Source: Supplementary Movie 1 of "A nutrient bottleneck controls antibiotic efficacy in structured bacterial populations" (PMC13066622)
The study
The authors immobilise stationary-phase E. coli in transparent granular hydrogel matrices, let antibiotic and nutrient diffuse in from a cell-free reservoir, and image cell survival and death by confocal microscopy at 37 °C.

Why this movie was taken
It is the condition with antibiotic but no added nutrient. Cells start at 10^8 CFU/mL; the reservoir holds 2048 µg/mL fosfomycin (about 250 times the minimum inhibitory concentration) and 0 mM glucose. A divider between the two sections is removed at time 0. Green is constitutive cytoplasmic GFP, which reports live cells with intact membranes; magenta is propidium iodide, a dead cell indicator. Three biological replicates are stacked as rows; in each, the dark strip at the left is the cell-free reservoir and the cell-containing matrix is to its right. The printed clock runs from 0.5 h to 24.5 h, about 0.5 h per frame. Scale bar 1 mm. The matching figure uses maximum projections of three slices 50 µm apart; the movie is probably the same, but this is not stated.

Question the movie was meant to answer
How do the green and magenta signals behave across the population over about a day of exposure to the antibiotic without added glucose?

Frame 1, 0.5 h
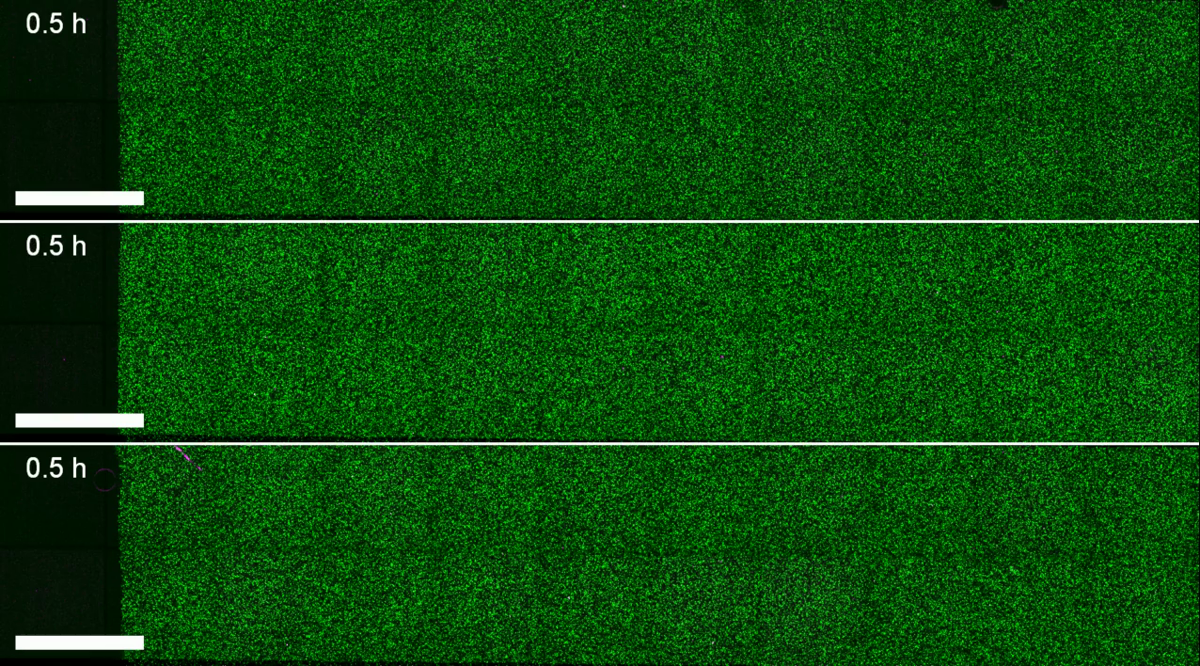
Stationary-phase E. coli sit trapped between packed hydrogel grains, facing a cell-free reservoir from which fosfomycin diffuses in. Fosfomycin is known to enter E. coli through the sugar-phosphate transporters GlpT and UhpT and to inactivate MurA, the first committed enzyme of peptidoglycan synthesis (PMC12993851). The drug does not punch holes itself. A cell that keeps growing and remodelling its wall without new precursors weakens it until turgor bursts the membrane, which would release GFP and let propidium iodide reach the DNA. Starved cells make little new wall, so the experiment asks whether a huge antibiotic excess can kill a population given no glucose to fuel growth, and whether any death depends on distance from the reservoir.

At 0.5 h the population is essentially intact: cytoplasmic GFP is retained at similar density from the reservoir edge to the far end, about 8.5 mm deep, in all three replicates. Propidium iodide marks only about ten scattered specks per replicate, with no excess at the edge; these are probably a few cells or clumps already dead at loading, or debris. The one bright streak in the third replicate, about 0.27 mm long, is far too large to be a cell and is probably a fibre. Such a small drug has probably already passed its inhibitory concentration several millimetres in, so intact cells near the edge suggest exposure without lysis so far, although half an hour is too early to call this tolerance.

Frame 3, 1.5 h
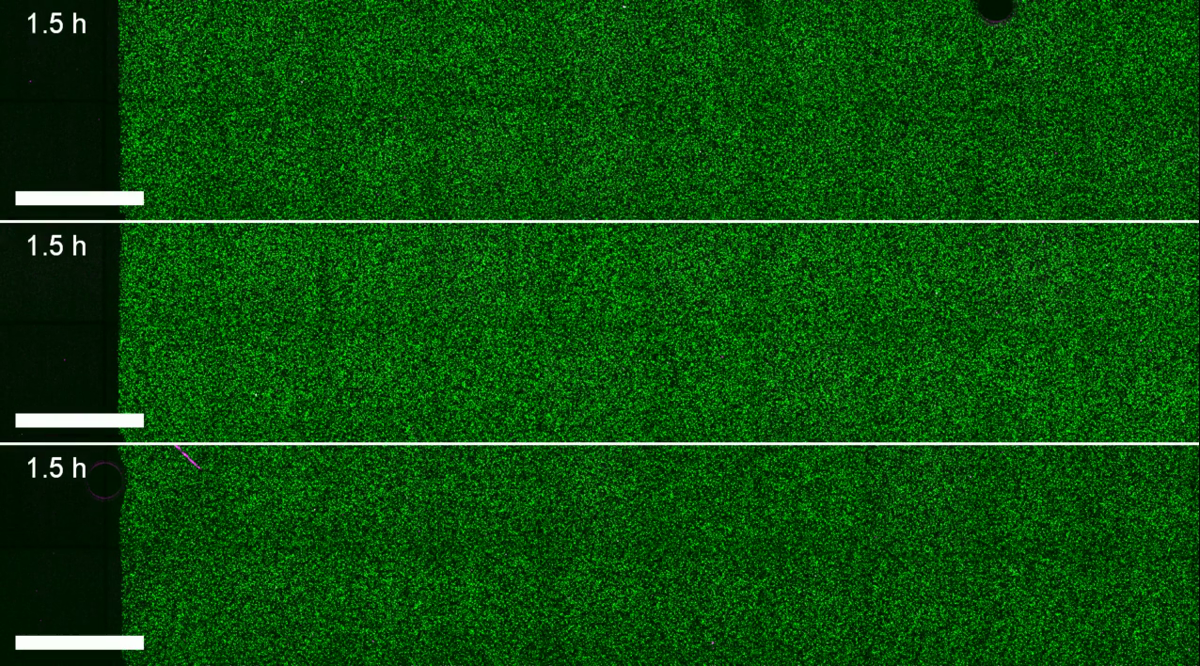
The population is still holding intact an hour later. Cells keep their cytoplasmic GFP at about the same density from the reservoir edge to the far end in all three replicates, and no zone of propidium iodide-positive cells has formed at the edge, where exposure is longest and strongest. For a molecule as small as fosfomycin, simple diffusion would by now carry the inhibitory concentration across most of the matrix, so lack of drug is an unlikely explanation near the edge.

MurA is probably inhibited there, but starved cells are inserting too little new wall for the block to become lethal. In growing E. coli, fosfomycin commonly causes lysis within an hour or two, though stationary-phase cells would need to leave lag first, so slow killing remains possible.

The dark void in the first replicate and the round object denting the third's edge both enlarge smoothly, probably as gas bubbles displacing matrix, not local killing.

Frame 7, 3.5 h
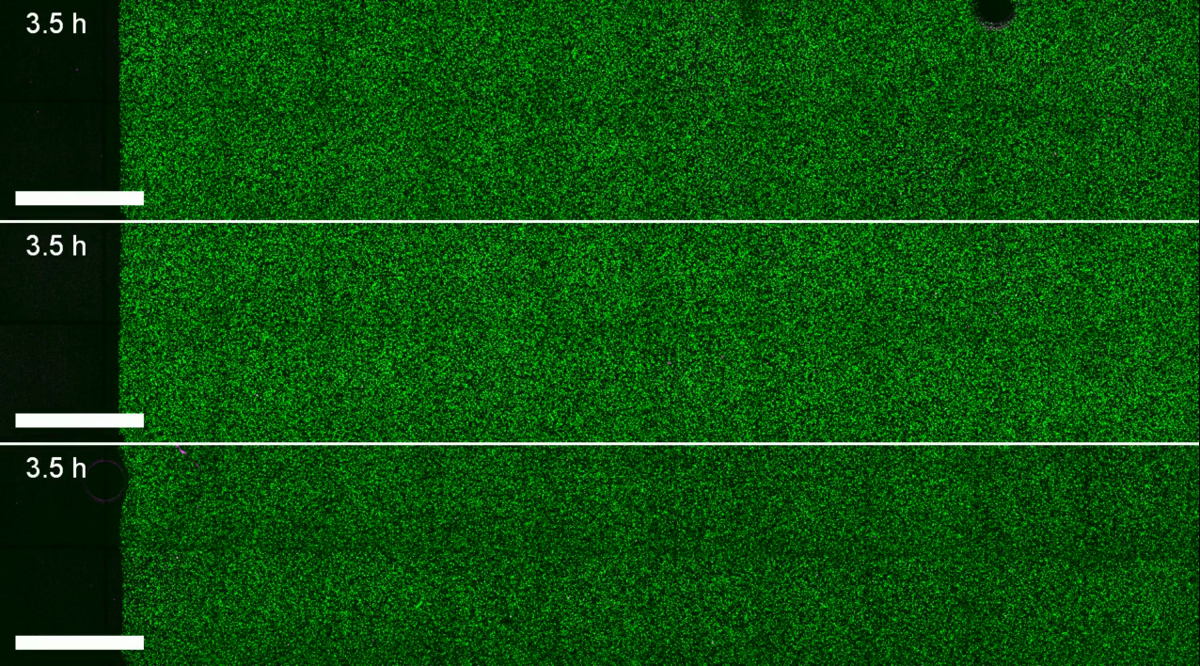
The population has not visibly changed over these two hours: cells retain GFP along the full depth of all three replicates, and no propidium iodide-positive front has formed at the reservoir edge. By now simple diffusion should have carried fosfomycin above its inhibitory concentration even at the far end, so drug shortage is a weaker explanation than it was at 1.5 h.

The exposed cells have also outlasted the hour or two in which growing E. coli commonly lyse. That fits starvation protecting them: with little wall expansion, an inhibited MurA leaves the existing peptidoglycan largely able to bear turgor. Low transporter expression or poor uptake in energy-depleted cells could contribute, and the movie cannot separate these. GFP retention shows intact cells, not that they could regrow.

The third replicate's slight banded dimming comes without propidium iodide gain, so it is probably optical. Its bright streak fades without any nearby change, consistent with a fibre leaving the imaged slices.

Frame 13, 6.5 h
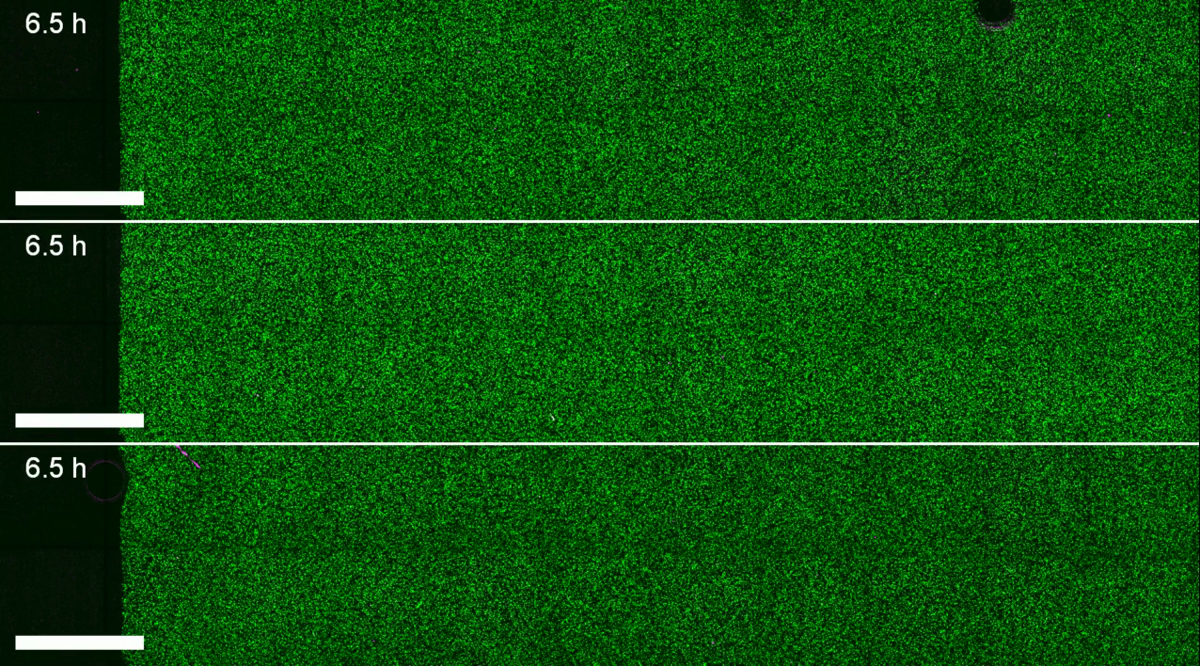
The population remains intact and shows no sign of growth three hours later. In all three replicates, cells keep their GFP at similar density from the reservoir edge to the far end, with no propidium iodide-positive front and no expanding bright clusters that would suggest microcolonies.

The longer wait weakens the idea that cells were simply delayed in leaving lag before lysing. Without glucose, most probably never resume the wall expansion that would make MurA inhibition lethal, so their old peptidoglycan still bears turgor. Limited fosfomycin uptake remains possible. GFP is a stable protein that can persist without new synthesis, so its retention shows containment, not active metabolism.

The third replicate's banding has softened, supporting an optical cause. Its streak has lengthened again, as a fibre shifting through the imaged slices would. The small bright object newly visible in the second replicate is tens of micrometres long, so it is probably debris rather than a dying cell.

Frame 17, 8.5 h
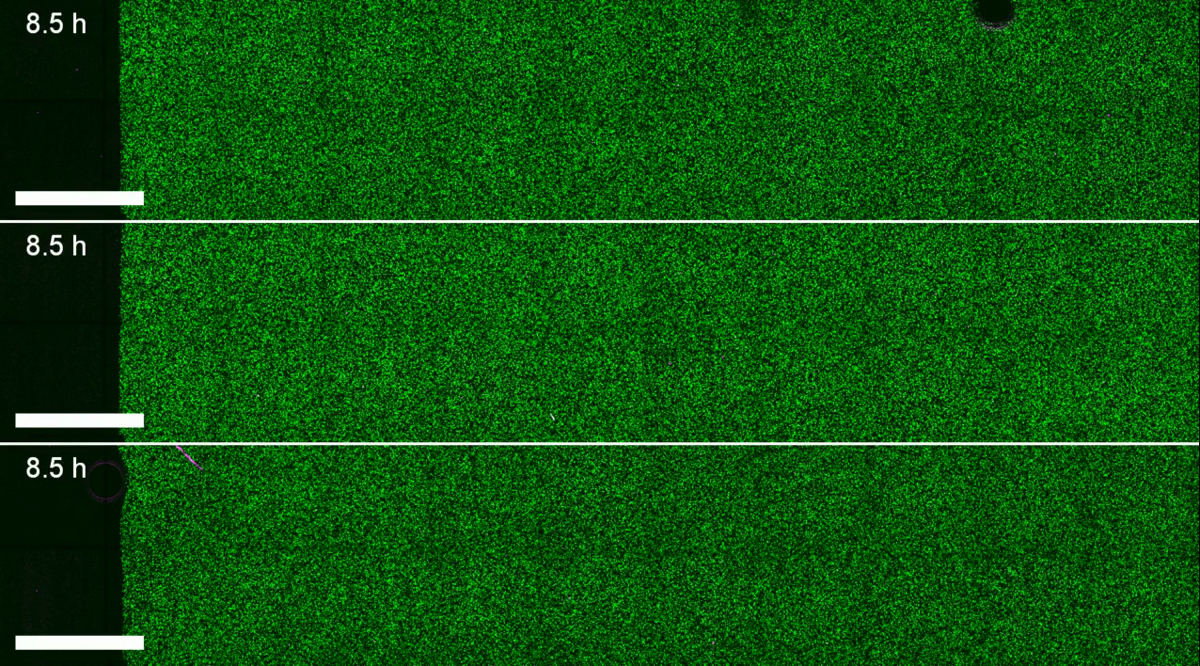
The population still shows no lysis or growth over these two hours: cells retain GFP from the reservoir edge to the far end in all three replicates, with neither a propidium iodide-positive front nor expanding clusters. Starved cells therefore still show no sign of the growth that would turn MurA inhibition into lysis, even after more than eight hours facing a large fosfomycin excess.

Nothing suggests a slow, dose-dependent killing zone at the edge, where cumulative exposure is greatest. GFP there is not lost; in the first replicate it is now about 14% brighter beside the reservoir than deep in the matrix. The image resolves only about 8 µm, several cell lengths, so weakly stained deaths could pass unnoticed. The visible propidium iodide specks, roughly ten to forty per replicate, are scattered through the depth, and many stay in place for hours. They look like isolated dead cells, clumps or debris, not a spreading process.

The third replicate's cells brighten by about a tenth at all depths while its fine GFP pattern also changes, as expected if the imaged slices shift, so this is probably not growth. The suspected gas bubble at its edge has begun to shrink, while the first replicate's void holds steady; cells beside both stay intact.

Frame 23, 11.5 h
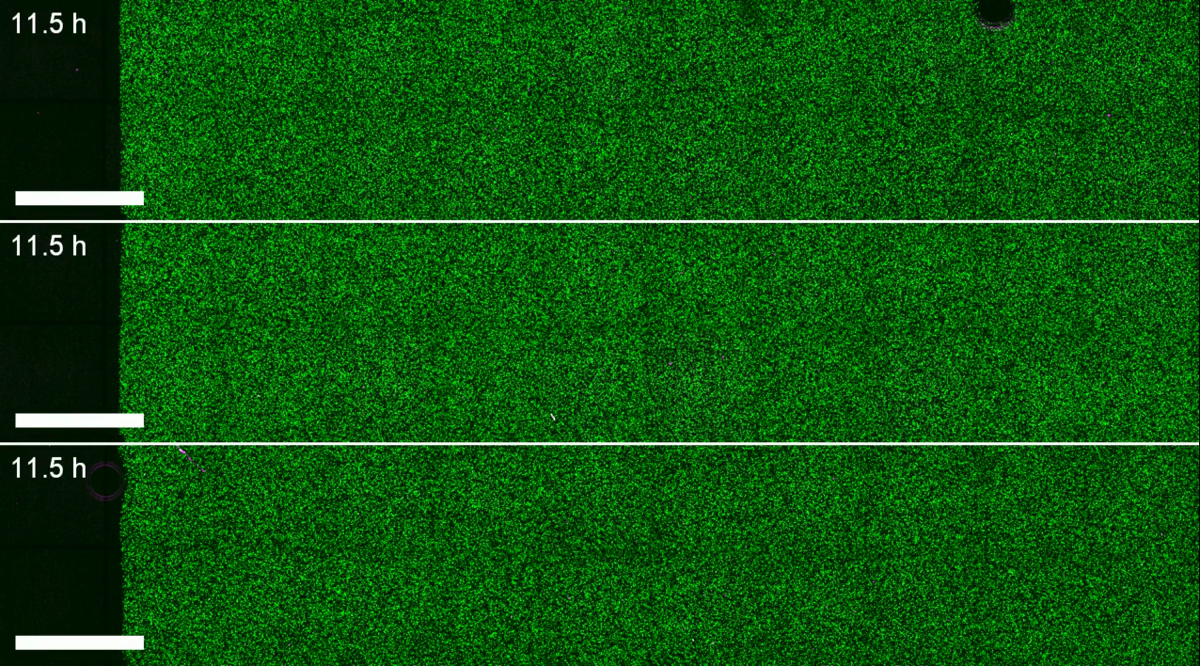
The starved population shows no lysis or growth over these three hours. In all three replicates, cells keep their GFP along the full depth, with no zone of propidium iodide-positive cells and no expanding clusters.

A weak depth pattern is nevertheless building, in the opposite direction to killing. Relative to the deepest cells, those in the first quarter millimetre have gained GFP signal since the start in every replicate, most clearly in the first, where they are now about 16% brighter. Oxygen or another condition set by the reservoir could favour GFP brightness there, or the matrix could pack slightly at its edge; the movie cannot separate these, and growth is not shown.

The drug has probably changed too, unseen. With free diffusion from a large reservoir, I would expect the far end to have risen since the first hours from around the inhibitory concentration to tens of times above it. Deep cells as intact as edge cells therefore suggest survival that depends little on dose, consistent with wall growth, not fosfomycin supply, limiting killing. Poor uptake by starved cells could give the same pattern.

There is also no sign that stored reserves, or nutrients leaking from a few dead cells, have fuelled enough regrowth to trigger visible lysis. Culturability remains untested.

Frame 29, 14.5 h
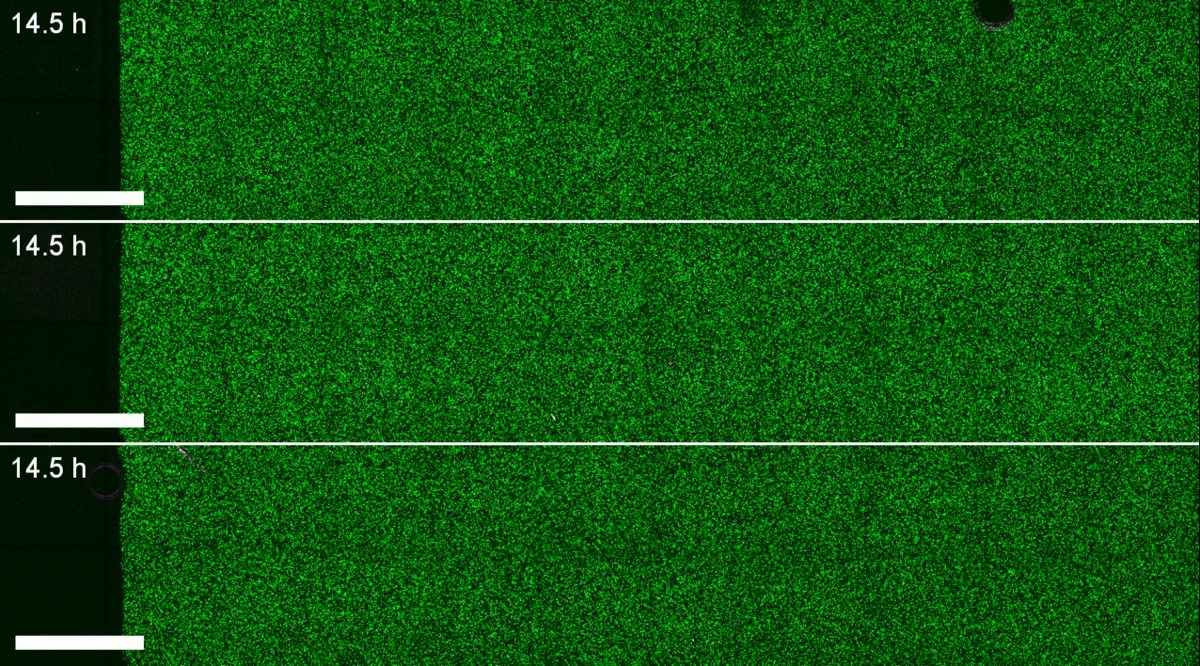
The starved population did not visibly change over these three hours. In all three replicates, cells keep their GFP from the reservoir edge to the far end, with no accumulating propidium iodide and no expanding clusters.

The fine GFP pattern near the edge also stays recognisably the same. This argues against hidden turnover, in which some cells divide while a similar number lyse. Turnover would rearrange the pattern and leave propidium iodide-positive remains. The trapped cells are more likely the same individuals, sitting without net growth while their old peptidoglycan bears turgor.

The case for survival does not rest on propidium iodide alone, because burst cells should also lose GFP and dim the population. Together the two signals make widespread lysis unlikely, though not the loss of regrowth capacity or scattered deaths below this resolution. Whether fosfomycin is entering these cells and blocking MurA, or is largely kept out by poor uptake, remains unresolved.

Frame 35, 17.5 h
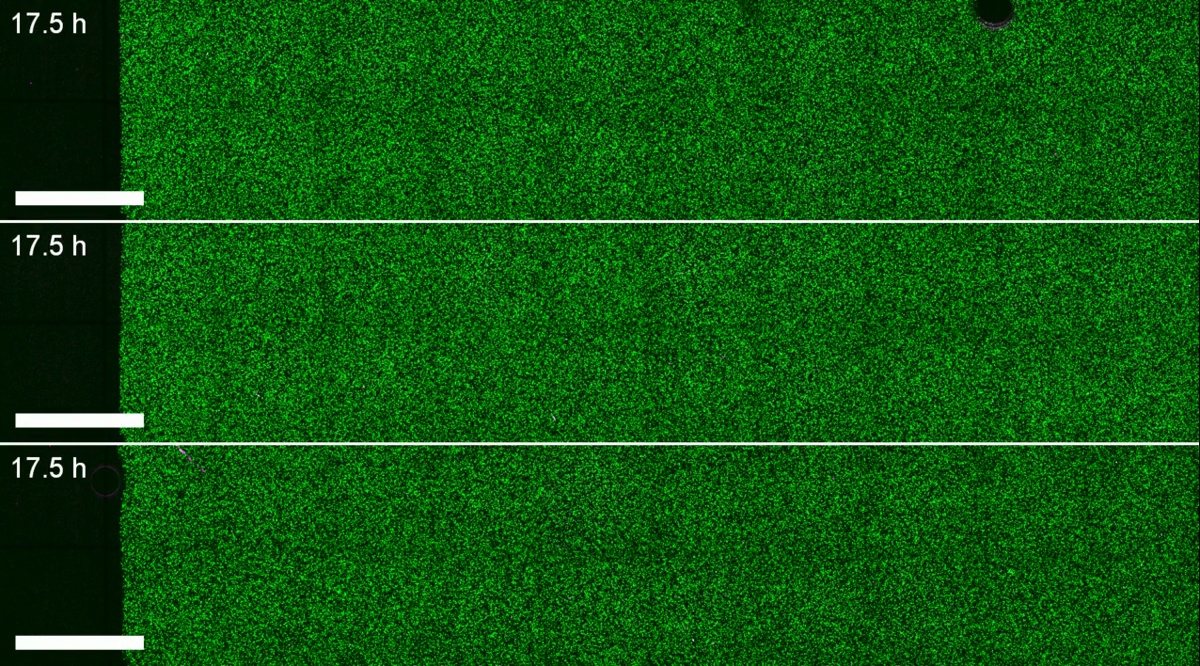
The starved population still shows neither lysis nor growth after three more hours. In all three replicates, cells keep their GFP from the reservoir edge to the far end, and no propidium iodide-positive zone forms.

The scattered propidium iodide specks, now a few tens per replicate, are mostly long-lived. One about 1 mm from the edge of the second replicate has stayed in place since the first frame, 17 h ago, so it was there before most of the drug arrived. It could be a dead cell or a small clump, though debris is possible at this resolution. The specks are not concentrated near the reservoir, so they do not mark the start of a killing front.

Fosfomycin is chemically stable in solution for days at 34 °C (PMC10537177), so loss of drug probably does not explain the continued survival. The absence of expanding clusters says little about resistance: mutants lacking GlpT or UhpT function, a common route to fosfomycin resistance, would also need a carbon source to form visible colonies. Starvation therefore probably holds susceptible and any resistant cells alike in non-growing survival.

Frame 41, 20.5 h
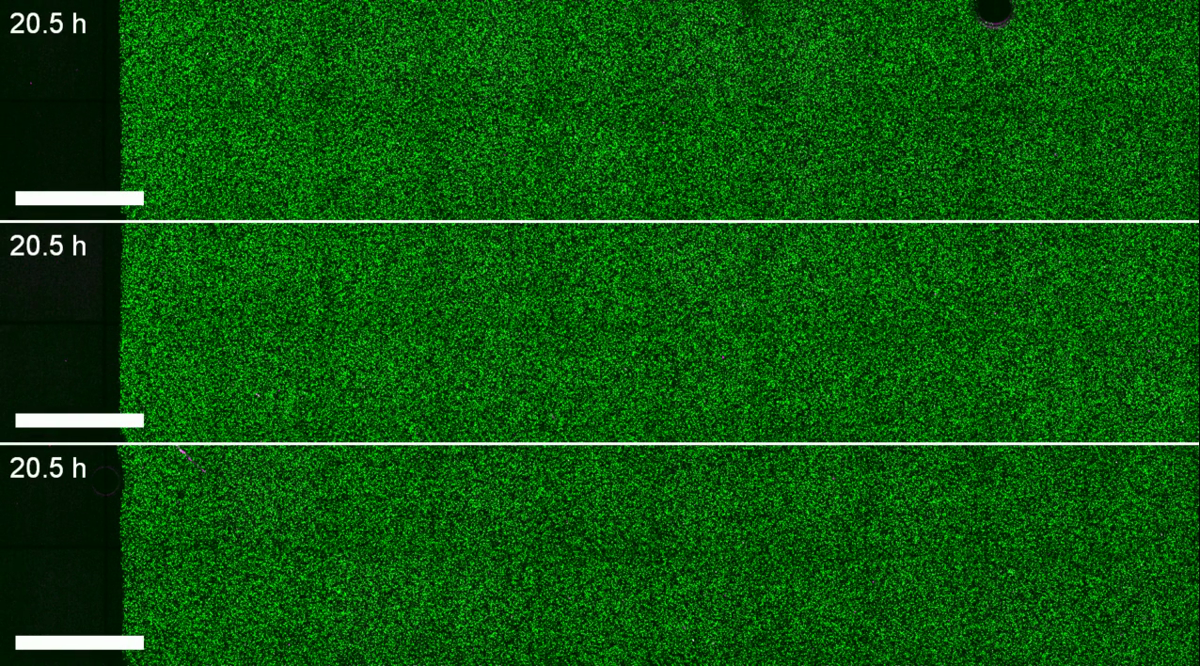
The starved population still shows no lysis or growth over these three hours. In all three replicates, cells keep their GFP from the reservoir edge to the far end, without a propidium iodide-positive zone or expanding clusters. In the second replicate, cells beside the reservoir have brightened to about 16% above the deepest ones, so the most exposed cells are again not losing GFP.

Two propidium iodide specks in the second replicate, one about 1 mm in and one nearly 5 mm in, have held their places continuously for 20 h. Two others that appeared within the first few hours have faded over this stretch. If these are dead cells, their stained remains can persist for many hours in the matrix. Steady widespread killing should then leave a large accumulating record. Instead each replicate shows only a few tens of specks, little changed since 17.5 h. Debris remains possible.

In other work, fosfomycin binds MurA's active site covalently (PMC12993851). Any drug that entered could therefore leave cells intact but unable to rebuild wall until they make new enzyme. Whether these cells are unharmed or carry such a latent block would need a glucose or regrowth test; GFP retention cannot distinguish them.

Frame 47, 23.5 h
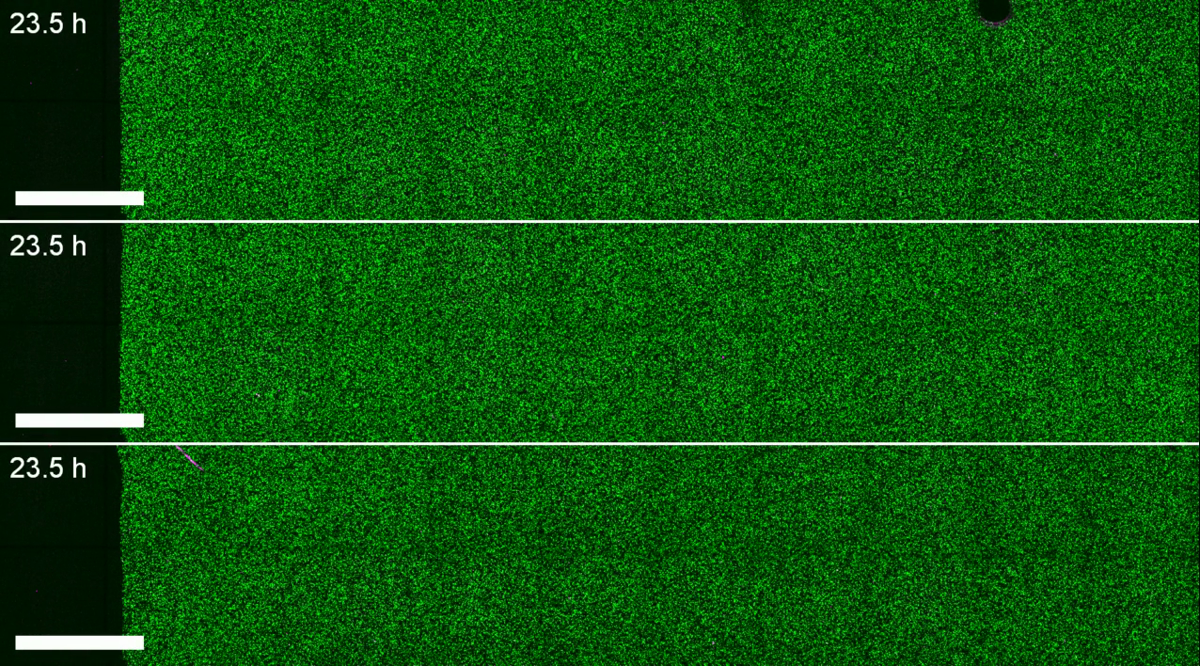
The starved population comes to nearly a full day of exposure without visible lysis or growth. In all three replicates, cells keep their GFP from the reservoir edge to the far end, and propidium iodide stays limited to scattered long-lived specks. Only the third replicate starts to dim slightly; its fine GFP pattern changes at every depth at the same time and its fibre brightens and lengthens, so the imaged slices have probably shifted. The bubble at that replicate's edge fades from view at about 22 h, and the cells beside it stay intact.

These cells have probably kept their membranes intact on stored reserves and recycled material. In other work, carbon-starved E. coli stop growing at once, yet almost all remain alive for more than 25 h (PMC13639054). With little wall expansion, a blocked MurA would leave the old peptidoglycan bearing turgor, so even about 250 times the inhibitory concentration has no visible lethal outlet.

The movie shows that excess fosfomycin alone does not visibly lyse this population within 23.5 h. Pinning the protection on missing glucose requires the matching glucose-fed condition, and regrowth remains untested.

